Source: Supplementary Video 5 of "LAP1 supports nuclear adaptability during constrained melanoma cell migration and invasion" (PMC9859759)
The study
The authors compare human melanoma cell lines from primary tumours and from metastases, including a pair from the same patient (WM983A, primary tumour; WM983B, metastasis). They ask how the nucleus and its envelope cope with mechanical stress and with migration through tight spaces.

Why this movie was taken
It is part of the basic description of nuclei in unconfined cells, before testing any gene. The cells are WM983A with no treatment named, stably expressing GFP-NLS (green), a GFP carrying a nuclear import signal. It fills the nucleus, and its distribution between nucleus and cytoplasm reports whether the nuclear envelope is acting as a barrier. No other marker is shown. Single panel, live spinning-disc confocal imaging at 37°C. The printed clock runs from 0 to 898 min, about 2 min per frame; the caption instead mentions 5 hours, so the clock is used here. Scale bar 10 µm. A companion movie shows WM983B cells.

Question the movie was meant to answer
How do the shape of the nuclei and the location of GFP-NLS behave over time in these primary tumour cells, and does the envelope barrier stay intact?

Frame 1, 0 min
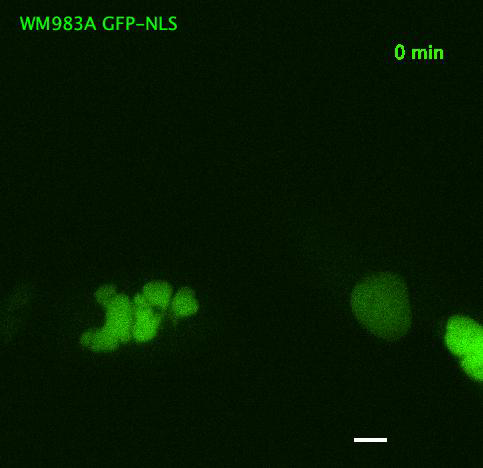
These melanoma cells keep GFP-NLS in the nucleus by continuous import: importins bind its signal and carry it through the nuclear pores, and RanGTP releases it inside. A closed envelope, supported by the lamina, limits leakage back out. From other work, a ruptured envelope spills such a reporter into the cytoplasm within minutes, and it returns once the hole is sealed and import resumes. Mitosis also releases it, but then the whole nucleus disassembles. The movie asks whether unconfined primary tumour cells keep nuclear shape and barrier without external squeezing.

At the start, the barrier appears to hold in all the clearly visible nuclei, since GFP-NLS fills them and the surrounding cytoplasm is nearly dark. Their shapes differ greatly. One nucleus is a smooth oval about 20 µm long, whereas its neighbour is a cluster of rounded lobes spanning about 35 µm, some apparently separate. This is probably one cell with a multilobed or fragmented nucleus, perhaps after a faulty division, though a single optical plane cannot show whether the lobes connect. Their broadly similar signal suggests that each is sealed and importing. A third, brighter nucleus is bilobed, or two nuclei overlap. The oval nucleus's dimness more likely reflects lower expression than leakage, as its cytoplasm is dark too.

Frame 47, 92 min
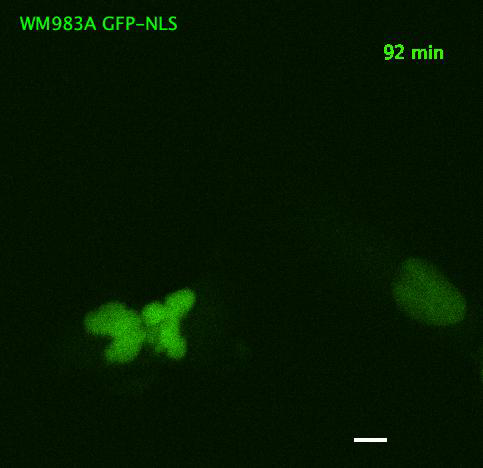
The nuclei are being pushed and pulled inside moving cells, and one envelope leaks briefly while the others hold. The dim oval nucleus develops an indentation by 16 min, deepest around 30 min, then largely recovers as it elongates and shifts about 15 µm. Actomyosin or microtubules probably press on the nucleus as the cell moves, and the lamina and chromatin help it spring back. GFP-NLS shows no cytoplasmic surge around it, so this bending does not visibly breach the barrier. Its bright neighbour also changes shape before migrating out of view. Its early notch disappears by 30 min, which favours one deformable nucleus over two overlapping ones.

The lobed cluster now resolves into two groups that stay paired while their lobes regroup. At 62–64 min the more divided group dims by about a tenth while the faint cytoplasmic GFP-NLS beside it more than doubles, and its nuclear signal is back by 66–68 min. This is probably a small rupture that closes within minutes. The haze stays on that group's side and its partner does not dim, which favours two nuclei in adjacent cells over one shared cytoplasm. Lobes that seem to merge may be moving through the optical plane rather than fusing.

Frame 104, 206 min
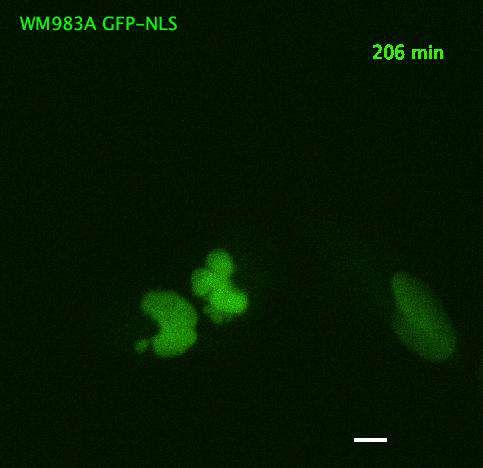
The paired nuclei keep reshaping as they travel about 17–20 µm together, and neither loses GFP-NLS to the cytoplasm. One smooths into a kidney shape while its partner stays divided into rounded lobes, so lobulation does not resolve equally in both. A small lobe protrudes from one tip of the kidney-shaped nucleus by 112 min, narrows at its base, and looks almost detached from 148 min onward. It may be a bleb on a thin neck, a micronucleus, or a lobe joined outside the optical plane. Its retained GFP-NLS argues against an open rupture there, though its dimness could reflect small size or weaker import.

A dark gap opens between the two nuclei by 206 min, supporting two separate nuclei over one lobed nucleus. Their hollows face away from each other, perhaps because centrosomes sit there, as in sister nuclei after division. The earlier one-sided haze suggested separate cells, but no cell boundary is visible here to confirm it. The dim oval nucleus notches again and lengthens, still without leakage.

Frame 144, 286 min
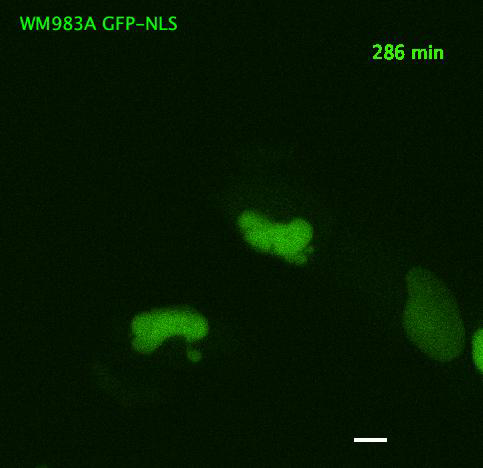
The envelope of the lobed nucleus ruptures widely, then reseals, without any imposed confinement. Within one 2-min interval, between 242 and 244 min, its GFP-NLS falls by nearly half and spreads through the cell. By 246 min the leading-edge arc has collapsed and the reporter fills a spindle-shaped cell body about 50 µm long, leaving the nucleus only slightly brighter than its cytoplasm. By 260 min the lobes have regained much of the reporter, and by 286 min only a faint cytoplasmic haze remains, so the hole must have closed enough for import to outpace leakage. Mitosis is unlikely: one lobed nucleus refills within about half an hour without dividing. The breach site is not visible; lamina-poor lobes under actomyosin tension are a plausible weak point. The cell shortens as it refills, and its nucleus jumps about 9 µm between 260 and 262 min.

The leaked reporter outlines a cell that excludes the kidney-shaped nucleus, which stays bright as it rotates and lengthens. This settles the earlier uncertainty: the pair occupies separate cells, now moving apart. The small lobe travels with the kidney-shaped nucleus and keeps its GFP-NLS, suggesting a tether, while the oval nucleus bends without leaking.

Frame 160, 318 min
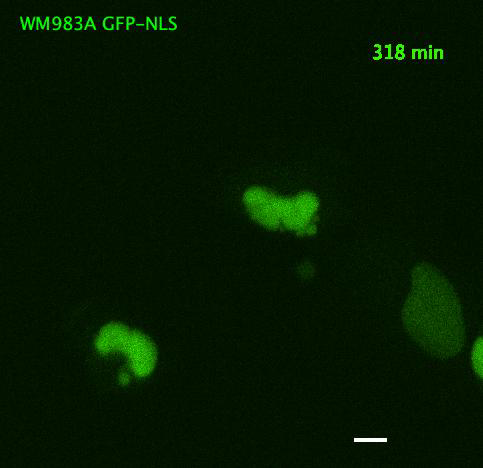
The two formerly paired cells keep migrating apart, and both envelopes hold. The separation between their nuclei grows from roughly 42 to 62 µm. The hollow of the lobed nucleus faces its direction of travel, and the kidney-shaped nucleus rotates until its hollow does too. Faint cytoplasmic arcs, probably ruffles at the leading edge, flicker ahead of each cell. This fits a centrosome and its microtubules seated in each hollow, though neither is labelled.

The cytoplasmic haze around the lobed nucleus fades further by 318 min with no new spill, so its repair holds over this interval. Its small lobes persist at the rear, which means resealing has not restored a smooth shape. The kidney-shaped nucleus's small lobe follows the rotation, again favouring a tether.

A dim round body about 5 µm wide enters from outside the field by 288 min and travels nearly 90 µm past the kidney-shaped nucleus to near the lobed one, slowing after 312 min. Neither nucleus shed it; it may be a cell fragment carrying cytoplasmic GFP.

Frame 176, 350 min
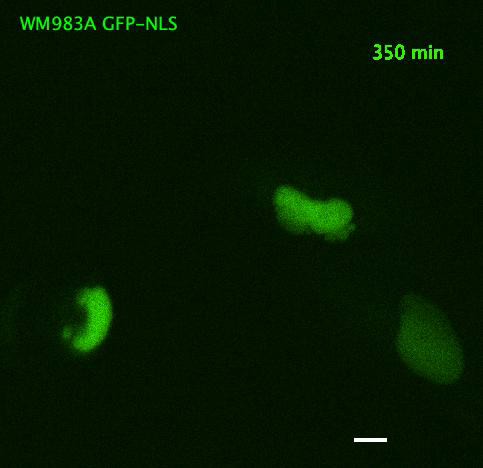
The two migrating cells continue to separate, their nuclei now about 73 µm apart, and neither envelope leaks again. The kidney-shaped nucleus turns its hollow toward its new heading and advances about 13 µm, while a faint cytoplasmic arc some 25 µm ahead probably marks the leading edge. Its small lobe shows a clear gap from the main body from 324 to 344 min, yet keeps pace and retains GFP-NLS. That makes a sealed micronucleus as plausible as a tethered bleb, since an out-of-plane neck cannot be excluded.

The lobed nucleus barely shifts until 328 min, then moves about 10 µm along its long axis, sideways to its hollow. A hollow facing the direction of travel is therefore not a fixed rule. Its outline smooths somewhat, but small lobes persist, now toward the front.

The dim oval nucleus springs about 5 µm away from its bright neighbour between 332 and 334 min, just as that neighbour leaves view the other way, so a contact between them may have released. It then slides about 13 µm by 350 min without leaking. The small round body resumes at 4–6 µm/min and leaves without attaching, which fits a drifting fragment better than part of either cell.

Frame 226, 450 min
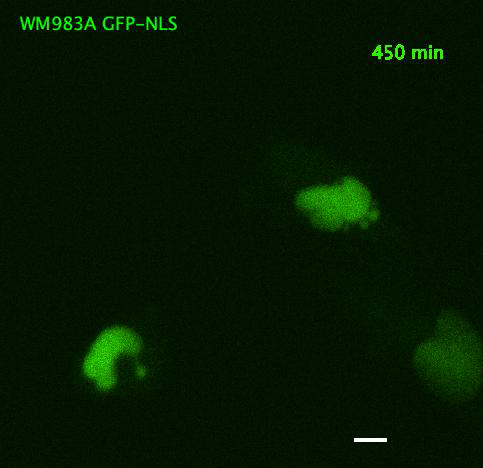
The envelope of the lobed nucleus opens again, and more than once. Between 354 and 356 min its GFP-NLS drops by about a third as the reporter fills its spindle-shaped cell. Import begins to refill it, but fresh spills follow at 362 and 372 min. At 374 min the cell shortens and its nucleus jumps about 9 µm; by about 390 min the nucleus is bright again. The neighbouring kidney-shaped nucleus does not dim, so bleaching or lost focus cannot explain this. Either the earlier repair gave way or new weak sites opened. In lamin-deficient fibroblasts, most rupturing cells also went through several rupture–repair cycles (PMC7529418). This nucleus then becomes more compact and knobbly, with buds about 2–3 µm wide at its rear.

The cell with the kidney-shaped nucleus meanwhile reverses course without leaking. Its faint cytoplasmic arc, probably the leading edge, has moved to the new side by 384 min, and its hollow swings through roughly 150° mostly afterwards, so protrusion appears to redirect first. Microtubules and actomyosin pulling through LINC complexes could supply the torque, though none is labelled. The small lobe stays by the same tip, and a faint neck at 416 and 434 min favours a tethered bleb. The oval nucleus notches deeply again by 450 min while keeping its reporter.

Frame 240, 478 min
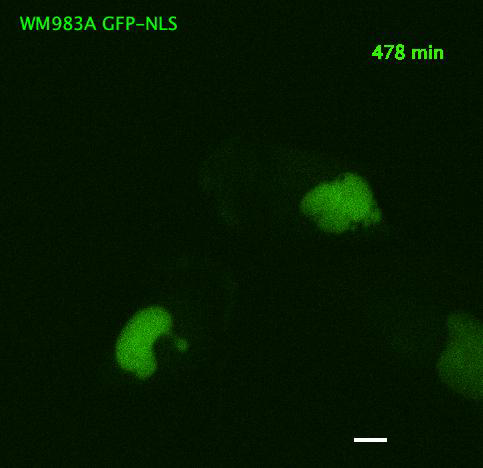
The cell with the kidney-shaped nucleus settles into its new course, and its nucleus advances about 10 µm toward the other cells with the hollow facing forward. A faint cytoplasmic arc, probably the leading edge, lies about 20 µm ahead of the nucleus by 478 min. As the nucleus moves, it straightens from a tight C into a shallower kidney. The small lobe is carried ahead of it, and a thin GFP-NLS-containing neck to the nearby tip is clearest from 468 min. This strengthens the case for a bleb sharing the nuclear interior over a free micronucleus. Neither part visibly leaks.

The lobed nucleus leaks briefly once more. Between 466 and 468 min it dims by about 15% while its cytoplasm brightens out to a pointed tail, and by 478 min the extra haze has gone. This is weaker than the earlier spills, which fits a small or quickly closed hole. The nucleus barely moves, although a faint arc some 40 µm away, opposite its budded end, suggests that its cell is extending a broad front. Protrusion alone evidently does not bring this nucleus forward at once. The oval nucleus shifts partly out of view, still notched and without visible leakage.

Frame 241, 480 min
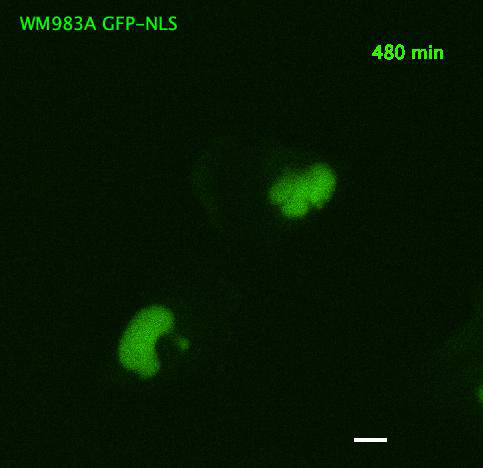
The cell with the lobed nucleus probably lets go at its rear, and stored tension snaps its nucleus forward. After barely moving while a broad front extended, this nucleus jumps about 12 µm toward that front within one 2-min interval, while the faint front arc shifts only slightly. The oval nucleus simultaneously recoils at least 13 µm the opposite way, almost entirely out of view. Such opposed jumps suggest that a mechanical link between the two cells broke, although no junction is labelled. The kidney-shaped nucleus and its bleb hardly move, which argues against a stage shift or a long recording gap.

The released nucleus becomes more compact, with deeper clefts between rounded lobes, and its small rear buds are no longer distinct. Lost stretch would let it shorten and thicken, slackening its envelope. GFP-NLS stays nuclear without a cytoplasmic surge, so the recoil does not visibly rupture it. The oval nucleus's barrier can no longer be judged.

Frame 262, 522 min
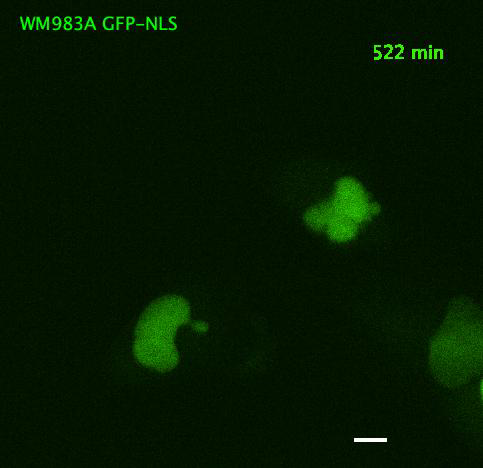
The cell with the lobed nucleus fails to turn its forward snap into migration. Its nucleus drifts back about 13 µm, roughly undoing the jump, while a faint arc remains on the former leading side until at least 516 min. Rearward actomyosin pull or renewed adhesion could drive this slower return. The rear buds reappear by 488 min, so they were probably tucked in or out of plane rather than lost. By 522 min clefts divide the nucleus into a cross of lobes, still holding GFP-NLS, so reshaping does not visibly reopen the envelope.

The kidney-shaped nucleus advances about 5 µm, hollow first. Its bleb becomes joined to one tip by a clear neck by 522 min, the strongest evidence yet for a tether.

A broad, dim nucleus enters from 494 min, probably the oval one returning, though its identity is uncertain. Its surroundings are much darker, so its barrier appears intact. The earlier break between cells remains a guess.

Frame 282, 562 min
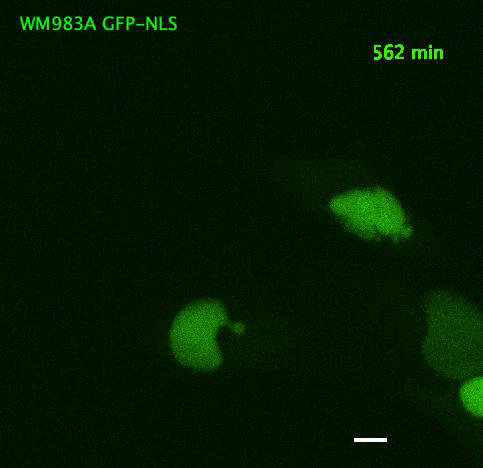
The cell with the lobed nucleus keeps flickering ruffles at its old front while its nucleus slips the other way. The nucleus moves about 9 µm away from that side, ending with roughly 4 µm of travel between 556 and 562 min. Faint arcs, probably ruffles, come and go there at 538 and 554–556 min, the last nearly 40 µm away. The arc has faded by 562 min, too short an absence to show that the front is lost, and the remaining cytoplasmic haze tapers that way. The nuclear cross is drawn out into a knobbly oval by 562 min, with buds at the end pointing along its path. Tension along the cell could do this by aligning the lobes. GFP-NLS stays nuclear, so this reshaping opens no visible breach.

The kidney-shaped nucleus advances about 12 µm, hollow first, and grows rounder. Its bleb stays necked to the same tip, making a tether the best reading. It also speeds up after 556 min, but the dim nucleus does not follow, arguing against stage drift. A brighter nucleus enters beside that dim one, and both retain their reporter.

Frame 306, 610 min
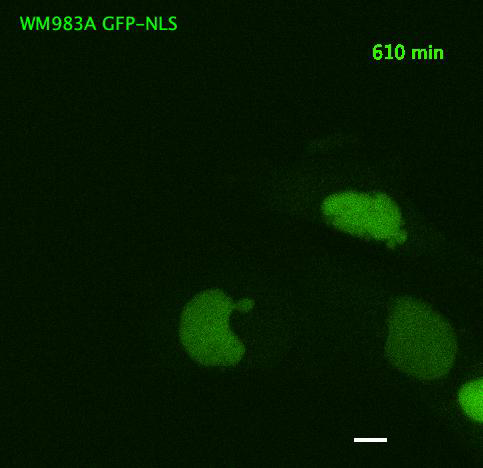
The cell with the lobed nucleus keeps probing its old front without carrying its nucleus there. Faint cytoplasmic arcs, probably ruffles, reappear nearly 40 µm ahead on that side at 578 and 594 min, then another lies at its flank by 610 min. Protrusion seems to wander while the nucleus shifts only 2–3 µm, perhaps because adhesions or opposing pulls anchor it. Its buds persist at the opposite end, and GFP-NLS stays nuclear.

The kidney-shaped nucleus advances about 4 µm and turns slightly, carrying its bleb with the same tip, as a tether would. Its free arm extends forward, and neither part visibly leaks.

The dim nucleus moves steadily about 11 µm toward this cell, its shallow hollow flattening as it goes. Its brighter neighbour advances, then retreats after 578 min, leaving a gap between them. The two nuclei do not move as one, but their cells could still be attached and pulling against each other. Both barriers appear intact.

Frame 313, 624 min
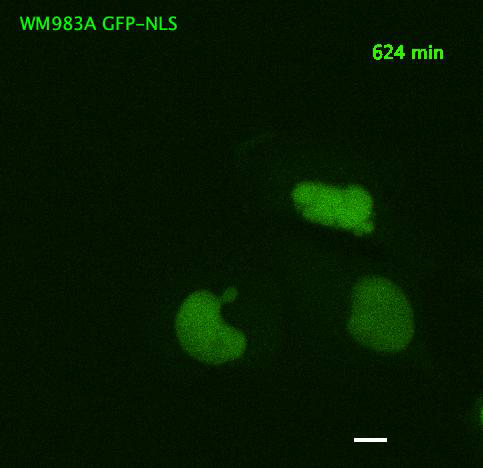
Two cells lose a mechanical hold within this interval, and their nuclei spring forward while their envelopes stay closed. First, between 610 and 612 min, the lobed nucleus jumps about 10 µm toward the faint arcs marking its front. Its rear buds become less distinct, then reappear by 616 min. Release at the cell's rear is again the likely cause, but this time the nucleus stays put through 624 min, supporting the old front as the active one.

Then, between 622 and 624 min, the dim nucleus leaps about 11 µm while its brighter neighbour recoils at least 9 µm the opposite way. The kidney-shaped nucleus barely moves, excluding stage drift. A snapped adhesion between these cells fits best. The dim nucleus becomes smaller in outline and slightly brighter, as expected if lost stretch lets it thicken, with no cytoplasmic surge. The neighbour's barrier can no longer be judged.

The kidney-shaped nucleus turns its hollow slowly, its bleb still tethered.

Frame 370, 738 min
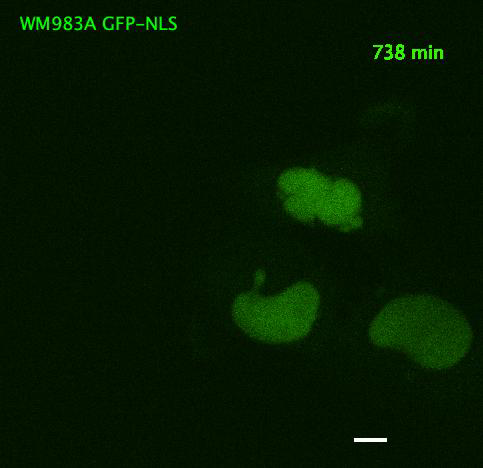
The dim nucleus finishes its spring, leaping another 11 µm toward the lobed nucleus between 624 and 626 min with its GFP-NLS intact. It slides back about as far by 648 min, surges about 11 µm again between 662 and 680 min, bending into a crescent, then retreats about 23 µm and lengthens from roughly 23 to 32 µm. Release of a hold followed by renewed pulling would give this back-and-forth. Even the stretching causes no visible leak.

The cell with the kidney-shaped nucleus turns again, and its nucleus rotates before it moves. The hollow swings about 60° toward the lobed nucleus, mostly by 662 min, while the nucleus drifts sideways; after 700 min it advances about 15 µm, hollow broadly forward, with over 6 µm of this in a single jump at 710–712 min. Cytoskeletal repositioning, perhaps of the unlabelled centrosome, probably precedes the pull. The bleb rotates with its tip on a visible neck, so both likely share one sealed envelope.

The lobed nucleus slims by 700 min and broadens again, its clefts and buds persisting, but makes little net progress. A faint arc lies on the old front at 720 min, then one appears near the budded side by 738 min. If both are its ruffles, protrusion is still switching sides, weakening my view of one established front.

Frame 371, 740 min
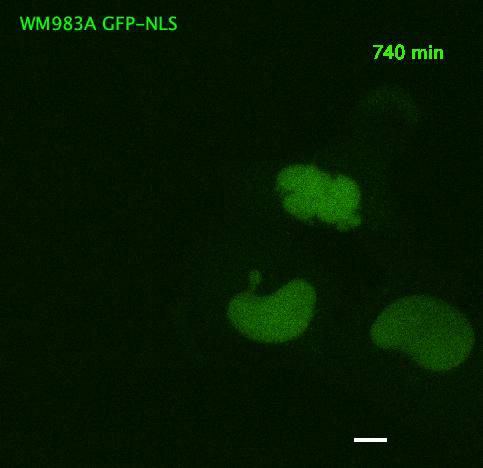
The cell with the lobed nucleus probably keeps extending its new protrusion while its nucleus stays almost in place. The faint cytoplasmic arc, about 30 µm beyond the nuclear edge on the flank nearer the buds, broadens and its outer rim moves outward by roughly 4 µm. About 2 µm/min is plausible for an actin-driven ruffle, although actin is unlabelled and no cell boundary proves that this cell owns it. The nucleus follows by only about 1 µm, so force from this protrusion has not yet visibly pulled it along. The cleft between the two lobes opposite the buds looks sharper, but a small focus shift could do that.

The kidney-shaped nucleus slides about 1 µm sideways to its hollow, its necked bleb moving with it, and the dim nucleus continues its slow retreat by under 1 µm. No nucleus snaps forward, and none loses GFP-NLS to the cytoplasm, so all three barriers appear intact.

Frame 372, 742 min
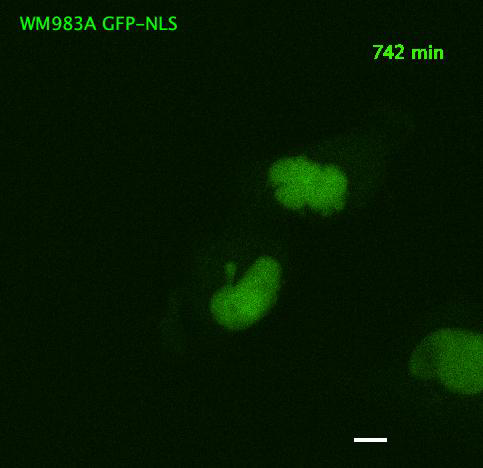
The kidney-shaped and dim nuclei spring apart, about 10 and 16 µm in opposite directions, most simply because a mechanical link between their cells gives way and stored actomyosin tension recoils both. The kidney-shaped nucleus narrows and turns its hollow roughly 35° toward its travel, with the necked bleb still attached. The dim nucleus becomes brighter except for a thin, dim lobe trailing toward its former neighbour, as expected if lost stretch lets its main body thicken.

The lobed nucleus also shifts about 5 µm, its rear buds less distinct, while the arc beyond it nearly vanishes and haze gathers closer in, probably a retracting protrusion. A new faint arc lies ahead of the kidney-shaped nucleus. Opposed motion rules out stage drift alone, but with all three nuclei and the arcs changing at once, an unrecorded time gap is possible, and so is a focus shift behind the brightening. The haze is far weaker than in the earlier rupture, so no envelope visibly opens.

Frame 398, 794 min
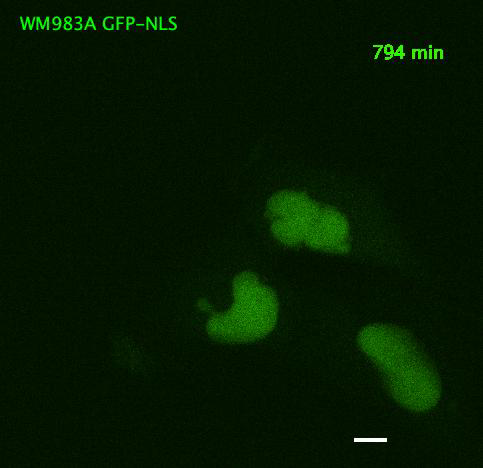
The dim nucleus springs about 8 µm toward the other cells in a single interval, between 792 and 794 min, after creeping back and evening out in brightness. It narrows and brightens as it goes, while its neighbours move by less than 1 µm, so drift cannot explain this. As in its earlier recoils, a hold on its far side probably released and lost stretch let it thicken.

The kidney-shaped nucleus bends more tightly while its cell probably extends a front away from the other two. Its shallow kidney becomes a deep C, mostly after 768 min, and the hollow turns another 20–30° toward a faint arc that ends about 25 µm ahead, twice as far as before. The nucleus itself moves only about 4 µm, so again protrusion and reorientation precede travel. The necked bleb swings into the hollow's opening, facing the arc, perhaps pulled by the same cytoskeletal forces.

The lobed nucleus slims by 750 min, then refills its outline, drifting about 11 µm toward the kidney-shaped one, half of it in the first 8 min. Faint arcs appear on different sides at 760 and 768 min, consistent with wandering protrusion. No nucleus visibly leaks GFP-NLS.

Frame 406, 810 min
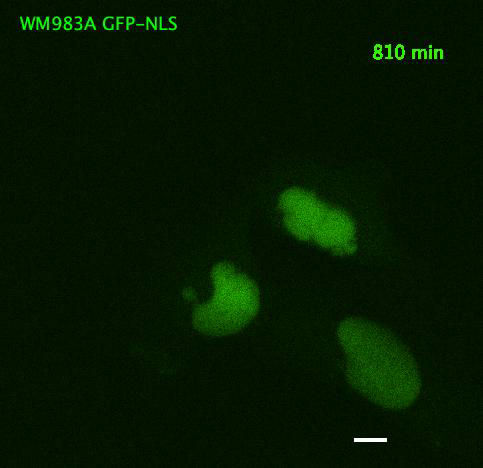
The dim nucleus spreads out while its envelope stays closed. It moves about 6 µm toward the kidney-shaped nucleus and broadens from a curved rod into a wide oval with a shallow notch. Its GFP-NLS dims gradually without a cytoplasmic rise, so flattening of the nucleus as its cell spreads fits better than leakage, although a focus shift could contribute. This is roughly the reverse of the compaction and brightening seen after its recoil.

The lobed nucleus shifts about 4 µm toward a faint arc, probably a ruffle, that becomes distinct by 800 min and broadens at 802 min. As the arc fades, the nucleus slides back about 6 µm and slims, its buds persisting. Here nucleus and protrusion do move together, probably through cytoskeletal coupling, but the front does not last.

The kidney-shaped nucleus advances about 6 µm, hollow and bleb first, following its earlier reorientation. Its distant arc has vanished by 796 min, so a steady front was not needed for this travel.

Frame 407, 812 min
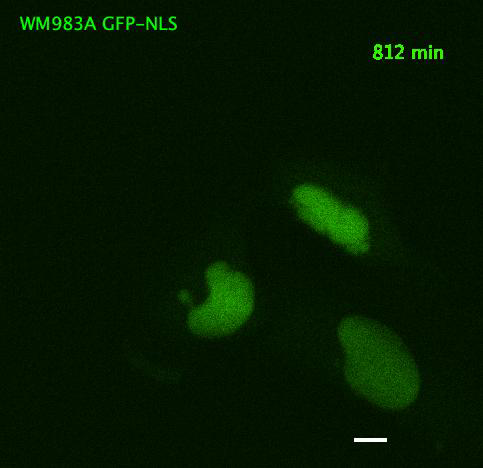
The lobed nucleus is carried about 4 µm away from the kidney-shaped nucleus in 2 min, while the kidney-shaped nucleus advances nearly 2 µm the other way, hollow and bleb first. The dim nucleus stays almost still, so stage drift is not the cause. A small release of tension between the two cells could produce the opposed motion, but it is weaker than the earlier recoils, and each cell pulling its own nucleus fits as well.

The lobed nucleus slims as it moves and its shallow side bulge flattens, probably because tension along its length draws the lobes into line; its bud persists. The cytoplasmic haze beside it stays faint, so this reshaping opens no visible breach.

The cell with the kidney-shaped nucleus probably renews a ruffle, as faint patches become a thin arc about 15 µm away. The arc lies to one side of the hollow's heading, so protrusion and nuclear orientation are not tightly aligned here. All three nuclei retain GFP-NLS.

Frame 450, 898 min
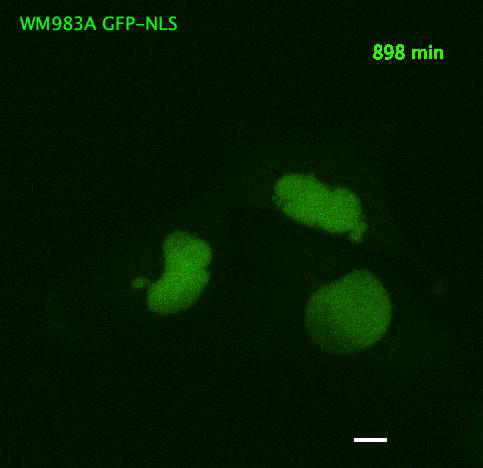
The cell with the kidney-shaped nucleus keeps migrating away from the others, but by detours. Its nucleus moves sideways about 8 µm by 840 min, falls partly back by 870 min, then advances about 10 µm, hollow and necked bleb first. Faint arcs, probably ruffles, appear ahead at 840 and 884 min. A second crease forms in its back, leaving a waist by 898 min, so forces probably act on both sides.

The dim nucleus spreads and rounds up, then springs about 9 µm toward the other cells between 870 and 872 min. Its outline shrinks by about a third and it brightens by about half, as in its earlier recoils, so another adhesion release is likely. It spreads again by 898 min.

In the same interval the lobed nucleus dims by about a tenth while its cytoplasm brightens, and it recovers within a few minutes. This is probably another small rupture, perhaps caused by the sudden change in tension if the cells touch. The nucleus broadens, drifts about 5 µm and keeps a more distinct bud. Over 15 hours, then, these unconfined nuclei deform continually, yet only the lobed nucleus visibly leaks. It does so repeatedly and recovers each time without becoming smooth.

